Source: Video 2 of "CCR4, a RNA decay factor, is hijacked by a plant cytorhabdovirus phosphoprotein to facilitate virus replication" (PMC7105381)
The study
The authors work on barley yellow striate mosaic virus, which infects cereals and planthoppers. They ask how its phosphoprotein (P) relates to CCR4, a host enzyme that shortens mRNA poly(A) tails, using fluorescent proteins expressed in Nicotiana benthamiana leaves.

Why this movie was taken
It is the solvent control (DMSO) for a test of latrunculin B (10 µM), which disrupts actin. P and barley CCR4 (HvCCR4) each carry one half of YFP (YN-P, YC-HvCCR4); the signal, shown green, appears where the halves come together, and the caption calls these spots inclusion bodies. Red is mCherry-HDEL, an endoplasmic reticulum marker; green over red looks yellow. Leaf epidermal cells, confocal, single merged panel, imaged 3 h after DMSO, given two days after infiltration. The label does not name the treatment; DMSO comes from the caption. The printed clock runs 20:46:09 to 20:47:24 (75 s). Methods give 3 s per frame for videos, which may not fit this file. Scale bar 2 µm. The last frame is black at the bottom, possibly an incomplete scan.

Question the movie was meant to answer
How do the green bodies behave over time, and where are they relative to the red network, without the actin drug?

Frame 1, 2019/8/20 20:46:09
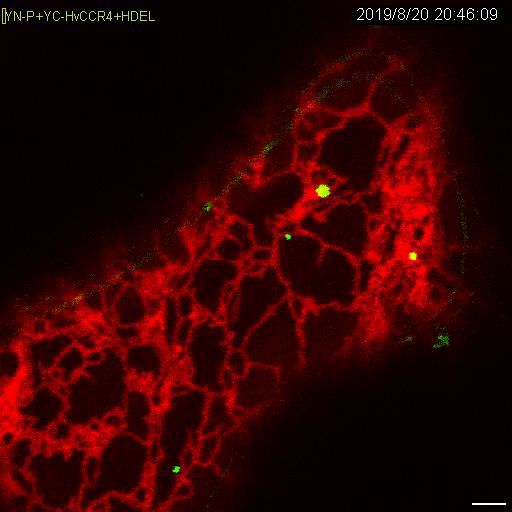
This is the cortical cytoplasm of a leaf epidermal cell, a thin layer normally pressed between plasma membrane and vacuole. Its ER is a continuous membrane system, and mCherry-HDEL, retained in the lumen, shows tubules meeting at three-way junctions around open meshes, plus denser patches that are probably sheets or tightly packed tubules. In plant cells generally, myosins on actin filaments remodel this network and drive organelle streaming. Actin itself is unlabelled here.

Viral P and HvCCR4 bring the YFP halves together in a few compact inclusion bodies. The largest, about 0.8 µm across, lies in an ER-rich region between meshes, and a smaller one overlaps a dense patch near the cell edge. Another sits beside a tubule bordering a large mesh, and one further down the cell lies close to tubules but largely off their signal. The bodies are therefore near ER, but one optical section cannot show attachment. Fainter, diffuse signal along the cell margin may be out-of-focus bodies or wall autofluorescence.

After 3 h in DMSO, the ER is open and extensively connected. With actin undisturbed by drug, the next frames can test whether bodies travel, and whether they keep company with moving ER. Because reassembled YFP is usually very stable, the signal marks where complexes have accumulated, rather than ongoing binding and release.

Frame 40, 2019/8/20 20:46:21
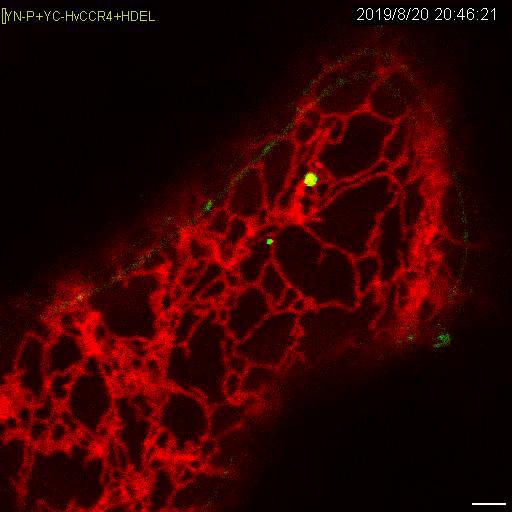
The ER and the inclusion bodies are both moving, and the bodies differ in how they move. The largest drifts about 0.7 µm away from the cell's narrow end, then reverses by about 1.3 µm, while the dense ER around it reshapes into strands and new tubules. The small body beside the large mesh shifts about 1 µm, then stalls at the mesh's corner tubule, so both keep company with nearby ER.

Near the cell edge, a body appears about 5 µm away 3 s later, then 2.5 µm back, and is gone by 20:46:18. If it is one body, it moves at 1–2 µm/s, typical of actin–myosin streaming, but these could be different bodies. ER there pulls into parallel strands, as expected along actin bundles. The lower body also vanishes, probably leaving the optical section.

The central mesh and its blind-ended tubule persist, so remodelling is local, and stage drift cannot explain the motion. The margin signal stays fixed, favouring wall autofluorescence.

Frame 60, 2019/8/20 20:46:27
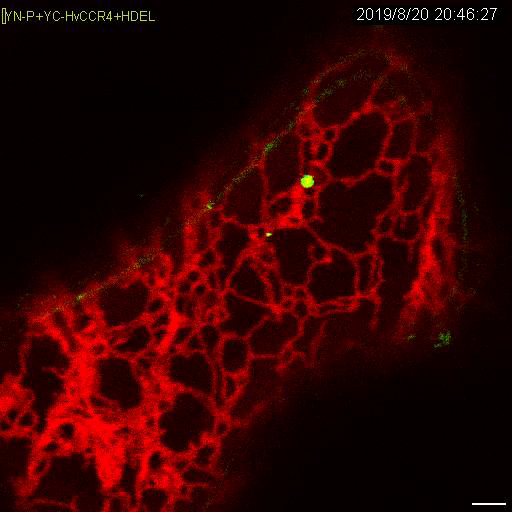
The ER keeps remodelling quickly while the two inclusion bodies still in view only jostle locally. The largest moves about 0.3 µm and partly back, staying at one end of a dense ER patch as the tubules around it rearrange. The small body shifts about 0.5 µm along the mesh border, then reverses by nearly 1 µm to an ER strand, where its signal shrinks, probably because it is leaving the optical section. Such short reversals suggest tethering or crowding by nearby ER more than steady transport, though neither is proven.

The central mesh, still undivided at 20:46:24, is now divided by a tubule near the former blind end. That tubule probably grew across and fused; in plants, RHD3-family GTPases are the likely mediators of such fusion (PMC3866526). Further down the cell, a dense ER mass appears at 20:46:24. Three seconds later dense ER remains close to that place, and another dense part lies about 4 µm further along. If the second part came from the first, ER spread at up to 1.3 µm/s, a streaming speed that fits active actomyosin in DMSO. This flow lies more than 10 µm from the two bodies, so their jostling beside it shows only that motion differs between regions of one cell.

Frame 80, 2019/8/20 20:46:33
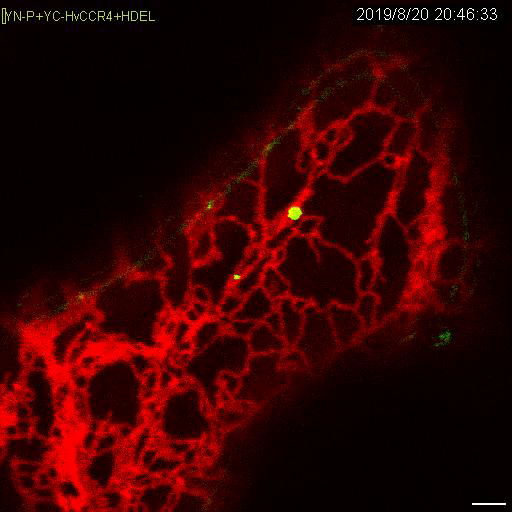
Both inclusion bodies now switch from jostling to a burst of directed travel, moving the same way, away from the cell's narrow end. The largest covers about 2 µm in 6 s, while the small one creeps 0.7 µm and then moves about 2.4 µm in 3 s, near 0.8 µm/s. Around them, the ER gathers into nearly parallel strands along their path, and each body ends on or beside a strand. Myosins probably pull ER along actin bundles here, but whether the bodies ride on ER, bind their own motors or drift in the streaming cytosol remains open. The fixed margin signal rules out stage drift.

This weakens my earlier preference for tethering over transport: the bodies can alternate between the two. The small body's recovered signal supports a focus change before.

The partition in the central mesh has gone, leaving a free-ended tubule that suggests breakage or retraction. Further down the cell, dense ER redistributes into a thick band within 6 s, so streaming remains vigorous in DMSO.

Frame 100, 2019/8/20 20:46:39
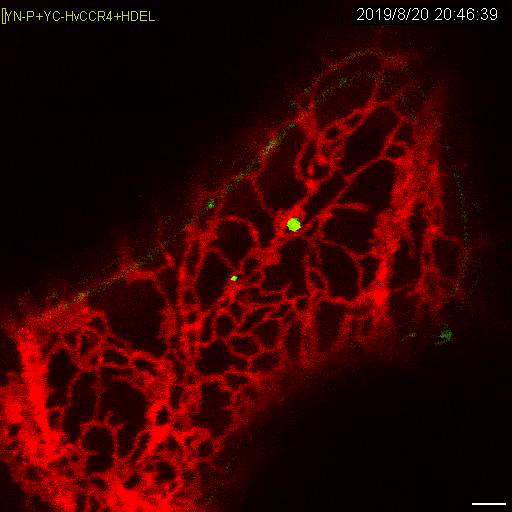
Both inclusion bodies leave their fast run and nearly park while the ER around them keeps streaming. The small body shifts only about 0.2 µm in 6 s and stays at a strand, where a thin tubule now meets it. The largest barely moves for 3 s, then slips about 0.8 µm further along its ER strand, still away from the narrow end, and ends beside a denser node. HDEL overlap with it falls by 20:46:39 although ER still surrounds it, which suggests ER lies beside or around the body rather than filling it. This stop-and-go motion fits intermittent coupling to actomyosin or moving ER, with pauses at junctions, but crowding could also explain it.

Further down the cell, the thick ER band thins into tubules. Blind-ended tubules fringe a large mesh at 20:46:36, and 3 s later a straight tubule spans it, probably by growth and fusion. Dense ER also spreads along the opposite flank, so the pause is local and streaming continues.

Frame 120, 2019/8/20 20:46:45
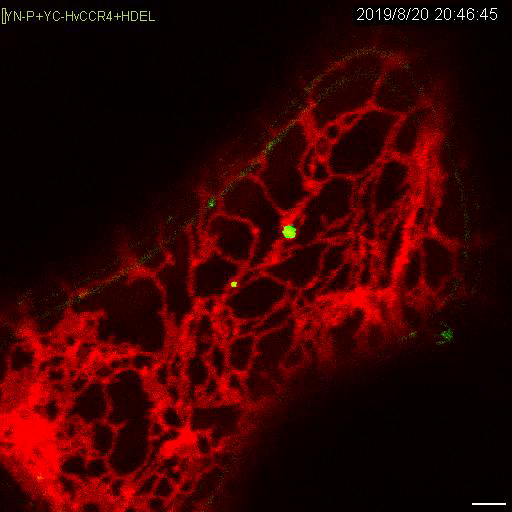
The two inclusion bodies are still parked, but they now jostle in step. Both shift about 0.4 µm toward the flank with the dense ER by 20:46:42, then swing back over the next 3 s, about 0.4 µm for the small body and 0.6 µm for the largest. Neither returns to its starting point: both end about 0.4–0.5 µm further from the narrow end. They stay about 4.5 µm apart, at opposite ends of the same ER strand, while the margin signal stays fixed, so stage drift is not the cause. A shared strand, or an unlabelled actin cable beneath it, probably swayed and carried both. Independent crowding explains this less well, although local cytosolic flow could also move both together.

The ER around that anchor reorganises much faster. Small meshes beside the small body give way to a larger oval one, and along the flank dense ER separates into parallel strands, with a thick patch at their base. Such alignment suggests pulling along actin bundles. The strand linking the bodies therefore seems to be a comparatively stable route, and the bodies stay with it rather than following the streaming ER nearby.

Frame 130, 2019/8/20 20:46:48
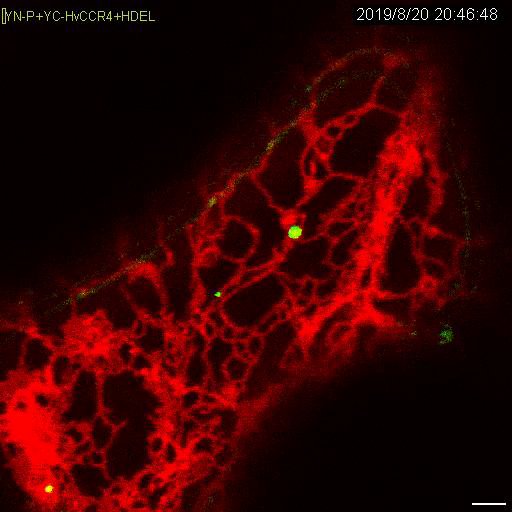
The two inclusion bodies uncouple: the small one moves about 1.1 µm in 3 s (roughly 0.4 µm/s), away from the cell's narrow end, while the largest shifts only about 0.3 µm the other way. Their separation grows from 4.5 to 5.8 µm, so the shared sway I described was at most a brief coupling. The small body's path follows the line of their ER strand, now resolved as two nearly parallel tubules, and it stops at the far end of one with little HDEL overlap. That fits movement along an unlabelled actin track beside the ER, although local cytosolic flow could also carry it. The largest stays against a dense ER knob, probably still held there.

Along the opposite flank, separate ER strands gather into one thick cable, probably as actomyosin bundles them. Further down the cell, a body becomes distinct in dense ER about 0.8 µm from an earlier faint spot, more likely entering focus than newly assembling.

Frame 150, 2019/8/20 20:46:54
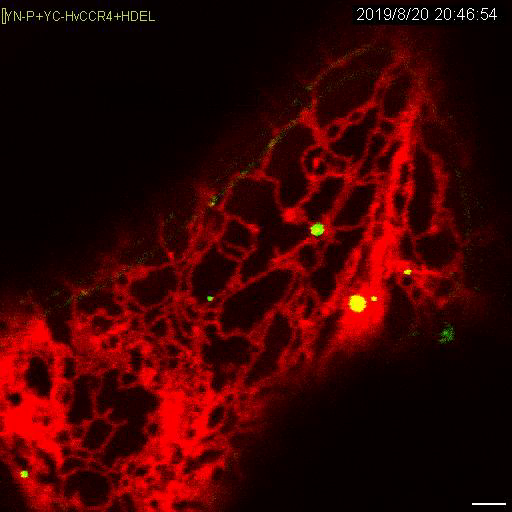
A new, larger inclusion body, about 1 µm across, now travels with streaming ER. It appears inside a dense ER mass on the opposite flank at 20:46:51, full-sized, so it probably streamed in or came into focus rather than assembled there. In the next 3 s it moves about 2.5 µm toward the cell's narrow end (0.8 µm/s), and dense ER still surrounds it. Joint transport along actin bundles is likely. Strong HDEL overlap could mean ER wraps the body or lies above and below it.

Small bodies also appear nearby, one at 20:46:51 and two at 20:46:54, too far apart in time to pair reliably.

The formerly largest body slips away from its ER knob, about 0.4 then 0.9 µm toward that flank, while the knob stays. This weakens my idea that the knob held it. The small body by the large mesh shifts under 1 µm per step, so neighbouring bodies experience very different movement.

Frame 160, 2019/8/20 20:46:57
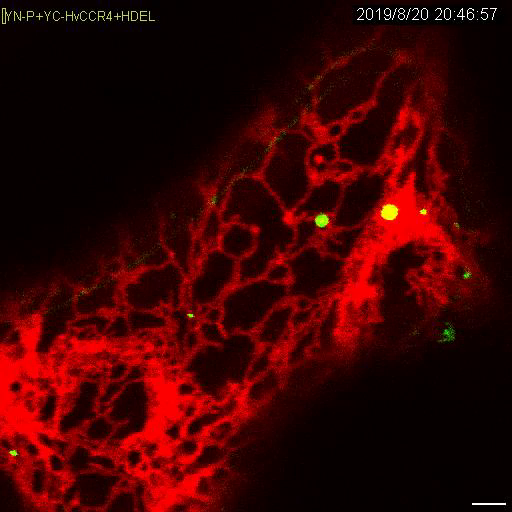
The large inclusion body speeds up along with the streaming ER. It travels about 5.7 µm toward the cell's narrow end in 3 s (1.9 µm/s, up from 0.8), and the densest ER advances with it, broadening the former cable into a wedge with trailing arms. Myosins pulling ER along actin bundles probably drive both, though bulk cytosolic flow could carry them together. The body now lies near the wedge's edge, so it need not be fixed to one patch of ER. A small body also lies in the wedge, but either earlier small body could be its source.

The medium body, only about 3–4 µm from this stream, moves just 0.6 µm. A thin tubule now runs from the ER knob toward it, so looser tethering there remains possible. The small body by the large mesh moves about 1.5 µm the opposite way, away from the narrow end. Such different speeds and directions point to separate local tracks or flows, not one cell-wide current.

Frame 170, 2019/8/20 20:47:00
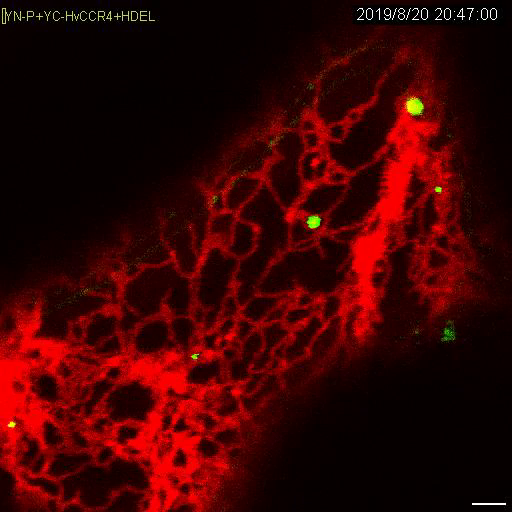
The large inclusion body keeps streaming, covering about 6.4 µm toward the narrow end in 3 s (2.1 µm/s, close to its previous speed). It ends near the far end of a route that ER strands already marked, with dense ER drawn into a cable behind it. It now lies at the cable's tip with less HDEL overlap, so it has probably outrun the ER that surrounded it earlier. This favours movement along a shared actin track over being locked to one ER patch, although bulk cytosolic flow remains possible.

The medium body shifts only about 0.5 µm, toward the ER knob. If the small body by the former large mesh is the same one, it moves about 2.4 µm the other way (0.8 µm/s), onto the edge of dense ER. Fine tubules have subdivided that mesh, and the dense ER further down has redistributed. Opposed motions thus persist in DMSO, again suggesting separate tracks.

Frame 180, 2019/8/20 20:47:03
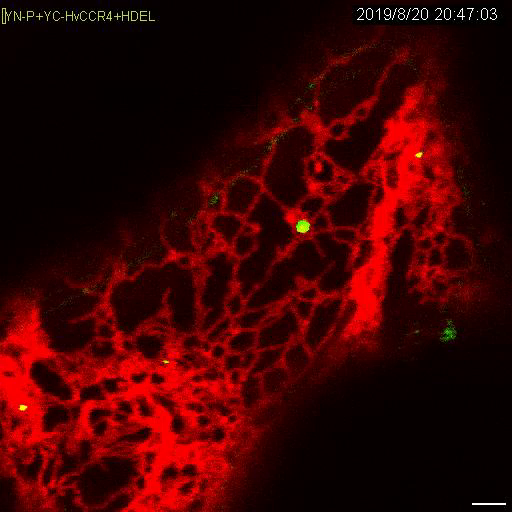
The large inclusion body leaves the optical section at the cell's narrow end, while dense ER fills the route it just travelled and extends about 1.5 µm beyond the earlier tip. A stable, 1 µm YFP complex is unlikely to dissolve within 3 s, so it was probably carried deeper or out of focus as the stream turned. A small body now lies in this broadened ER mass. If it is the one seen earlier on that flank, it moved about 2.3 µm (0.8 µm/s) toward the narrow end.

Meanwhile, the medium body edges 0.7 µm back against the ER knob it had left. This second step toward the knob restores some support for loose tethering there, which I had downgraded, though contact remains unproven.

Further down the cell, two small bodies move in opposite directions, about 1.2 and 1.8 µm, within dense ER. Around them, a large mesh breaks up into small ones and strands, again showing local, vigorous remodelling, probably driven by actomyosin.

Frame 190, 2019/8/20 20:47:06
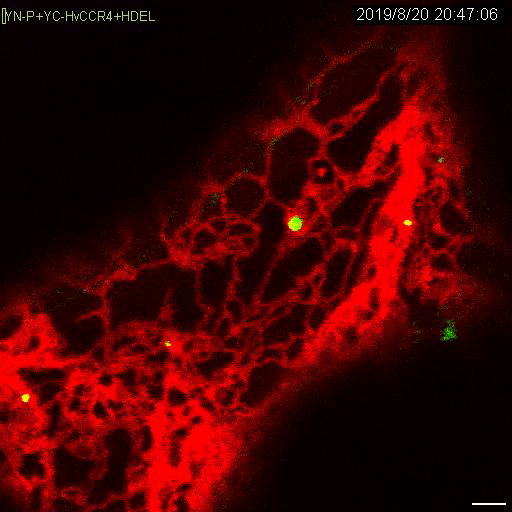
Along the flank where the large inclusion body streamed, dense ER now forms a continuous cable reaching about 3 µm further from the narrow end, while its upper tip thins and draws back about 0.5 µm. Either ER is flowing back down this flank, or new ER is entering from the cell body and joining the cable. A small body in the cable supports backward flow if it is the one seen before: it would have moved about 4 µm (1.3 µm/s) away from the narrow end. However, a fainter body also appears near the earlier position, so the match is uncertain. Bidirectional actomyosin tracks could explain a reversal, as could local flow.

The medium body shifts only about 0.5 µm, onto the ER knob's former position, and HDEL now rims it. This third step toward the knob strengthens the case for loose tethering, though ER could simply be packing around it. Nearby, tubules gather into an oval, finely meshed patch. Further down the cell, two small bodies move just 0.6 and 1.0 µm, so movement remains local.

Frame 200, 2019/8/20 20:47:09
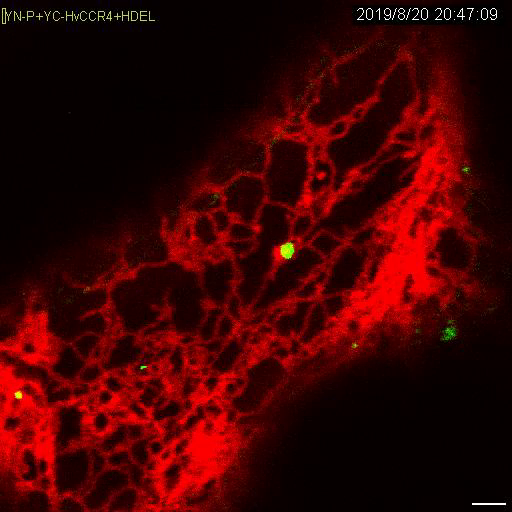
Dense ER drains from the narrow-end part of the flank cable, leaving thinner, roughly parallel strands there, while the mass concentrates further back. This supports the backward flow I proposed, probably driven by actomyosin, though ER could also have spread out of the section. The cable's small inclusion body has gone. A fainter one appears about 8 µm back along the same flank; if it is the same body, it moved at 2.6 µm/s, but the gap is too large for a confident match.

The medium body moves about 1.6 µm away from the narrow end, its largest step in several intervals, and a compact ER knob now sits against its side. The nearby ER ring barely moves, so the local network was not carried as a whole. Body and adjoining ER may have travelled together, which fits a mobile tether better than a fixed anchor, although it could have met a different knob.

Further down the cell, dense ER opens into polygonal meshes. One small body there moves about 2 µm and another only 0.5 µm, so transport remains uneven.

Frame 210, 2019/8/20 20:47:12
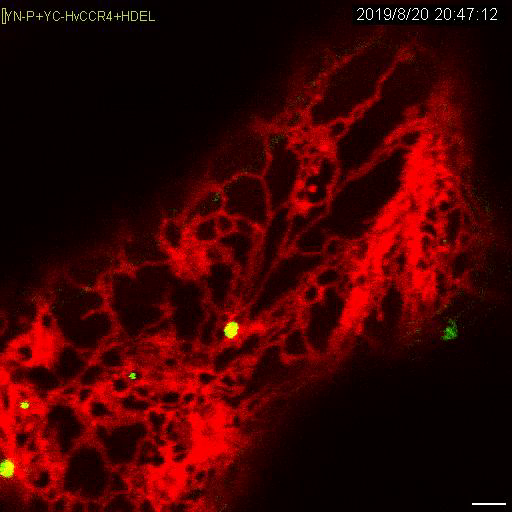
The medium inclusion body, slow for most of the past half minute, breaks into a fast run. It travels about 5.7 µm away from the narrow end in 3 s (1.9 µm/s), as fast as the large body in the flank stream but in the opposite direction. An ER tubule already led from it to the junction where it now lies, and long, nearly parallel strands converge behind it. Myosin-driven transport along an unlabelled actin bundle shared with this ER is likely, though local cytosolic flow remains possible. The previous step now looks like the start of this run, and any tether to ER must be releasable or mobile. Stronger HDEL overlap fits entry into denser ER.

Further down the cell, two small bodies shift only 0.7–0.8 µm, while another large body appears at the edge of view, probably carried in. Along the flank, dense ER splits into parallel strands and is again prominent toward the narrow end, so my backward-flow reading was not a lasting drain.

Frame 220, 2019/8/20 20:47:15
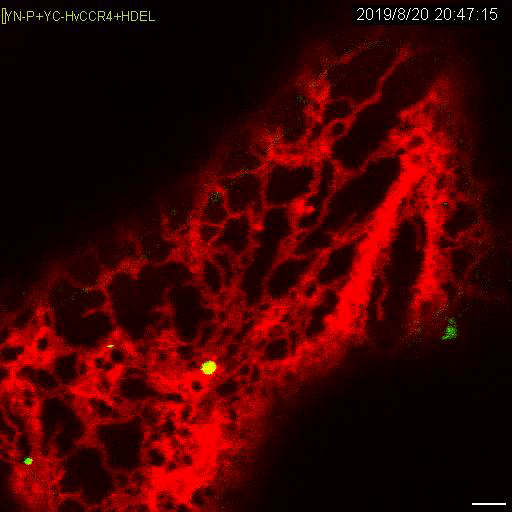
The medium inclusion body keeps heading away from the narrow end but slows, covering about 2.6 µm in 3 s (0.9 µm/s, down from 1.9), and enters dense, finely meshed ER. The converging strands behind it have already given way to small meshes, so the ER along its route is short-lived. An unlabelled actin track could outlast that ER pattern, but crowding or slower local flow could equally explain the slowing.

Along the flank, the separate ER strands coalesce into one thick, straight cable beside a thinner one, with a nearly ER-free gap between them holding a few thin tubules. Actomyosin bundling is the likely cause. Toward the other cell edge, the finely meshed patch, which had condensed 3 s earlier, loosens into open meshes. Closer to the narrow end, the ER ring around an HDEL-positive dot collapses into a small knob beside the dot. ER therefore bundles in one place while it opens in another.

Further down the cell, the large body at the edge of view is gone. The small body now near there could be its out-of-focus remnant, or an earlier small body displaced 3.3 µm. Another appears only as a thin streak, probably moving fast during the scan or leaving focus.

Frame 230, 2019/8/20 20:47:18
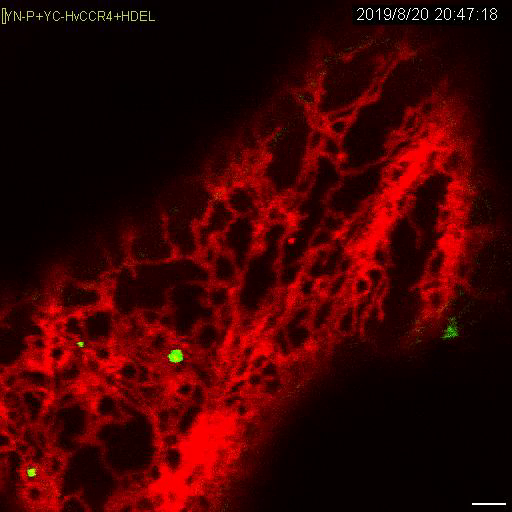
The flank ER cable, straight and thick 3 s ago, unravels from its base. Its dense lower end retreats about 3–4 µm toward the cell's narrow end, leaving wavy, roughly parallel tubules, some apparently free-ended, and a small ring, while its upper end hardly advances. Myosins may have pulled ER up the actin bundle faster than it was replaced, but the dense ER could equally have dispersed into these tubules or left the section. The neighbouring cable thickens, so some ER may be moving between routes.

The medium inclusion body continues away from the narrow end, 2.0 µm in 3 s (0.7 µm/s, from 0.9), veering toward the opposite flank. HDEL overlap drops as it enters paler, finely textured ER, so it again moves without a fixed ER coat. Its gradual slowing and turn fit a change of track or local flow.

A compact small body lies 1.8 µm beyond the earlier streak. If they are the same, motion during the scan explains the streak better than focus loss. The lower small body shifts only 0.7 µm.

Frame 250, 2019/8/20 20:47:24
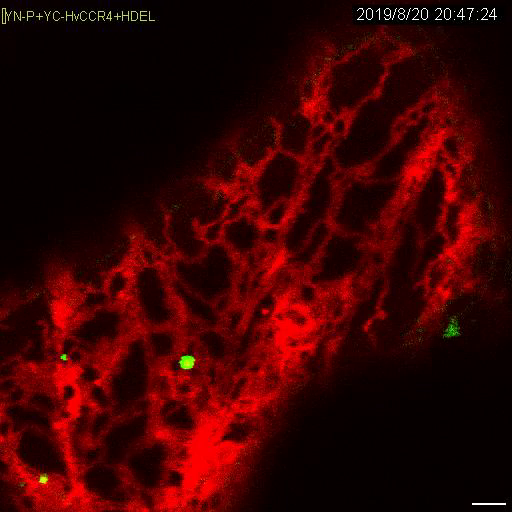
The medium inclusion body's run ends: it shifts 0.8 µm sideways, toward the dense-ER flank, by 20:47:21, then hardly moves (about 0.1 µm). It parks where ER strands border small meshes, although the meshes around it are newly rearranged, so a stable ER anchor is not required. Release from an actin track, crowding or slack local flow could each explain the stop.

Further down the cell, a small body moves about 0.8 µm toward the near flank, then 1.7 µm back onto the end of a dense ER strand. Another shifts 0.7 µm, and a fainter neighbour seems to move with it, perhaps in shared flow.

The flank cable pales, then is dense again only nearer the narrow end, while an ER mass further back curls into a ring and shifts about 1.2 µm the other way. ER on this side of the cell is therefore not cleared in one direction only. An HDEL-positive, YFP-negative dot, if the same one, travels 3.3 then 1.1 µm away from the narrow end, so fast movement is not unique to inclusion bodies. In DMSO, bodies remain mobile, stop-and-go and close to ER; actin dependence needs the latrunculin movie.

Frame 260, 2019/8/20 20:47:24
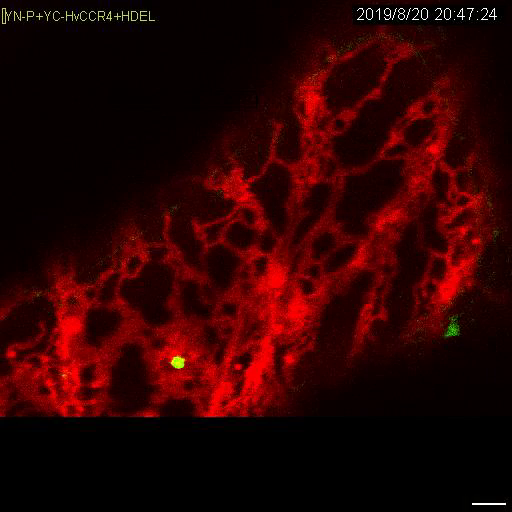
The medium inclusion body stays parked while the ER around it is rebuilt again. It shifts only about 0.5 µm, away from the dense-ER flank, as small meshes beside it give way to more continuous, sheet-like ER. Its HDEL overlap rises without a long move, so ER probably packed around, above or below it rather than the body travelling into denser ER. Overlap therefore reports changing surroundings as well as movement, and does not prove attachment.

Nearby, the ER ring is replaced by parallel strands meeting at a dense node, probably through actomyosin pulling, while the flank cable loosens into meshes nearer the narrow end. The HDEL-positive dot, if the same one, lies about 3.7 µm further from that end, so streaming continues beside the nearly stationary body.

One small body is lost, leaving at most a faint spot about 1 µm away, probably out of focus. The other's position was not scanned, so its absence says nothing. The clock has not advanced, so I give no speeds.

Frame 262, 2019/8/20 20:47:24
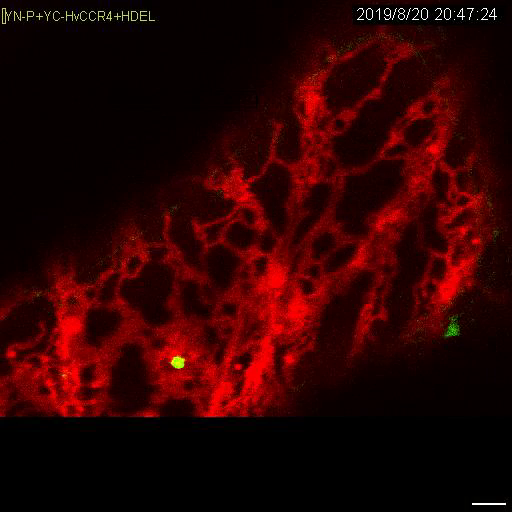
The cell shows no new behaviour here: the medium inclusion body, every ER tubule and mesh, and the HDEL-positive dot are exactly where they were, and the clock has not advanced. ER in this cell visibly rearranged in every earlier 3 s step, so this is almost certainly the same incomplete scan shown again, not an arrest of streaming or a firmer anchoring of the body. It therefore adds nothing to the case for the body being parked.

The answer for DMSO rests on the earlier scans. P–HvCCR4 bodies stayed compact and alternated between pauses and runs of up to about 2 µm/s, in different directions in neighbouring regions. They stayed near or overlapping ER, but their ER surroundings kept changing. Actomyosin-driven transport is the likely cause, but actin was not labelled, and only the latrunculin B comparison can test that dependence.

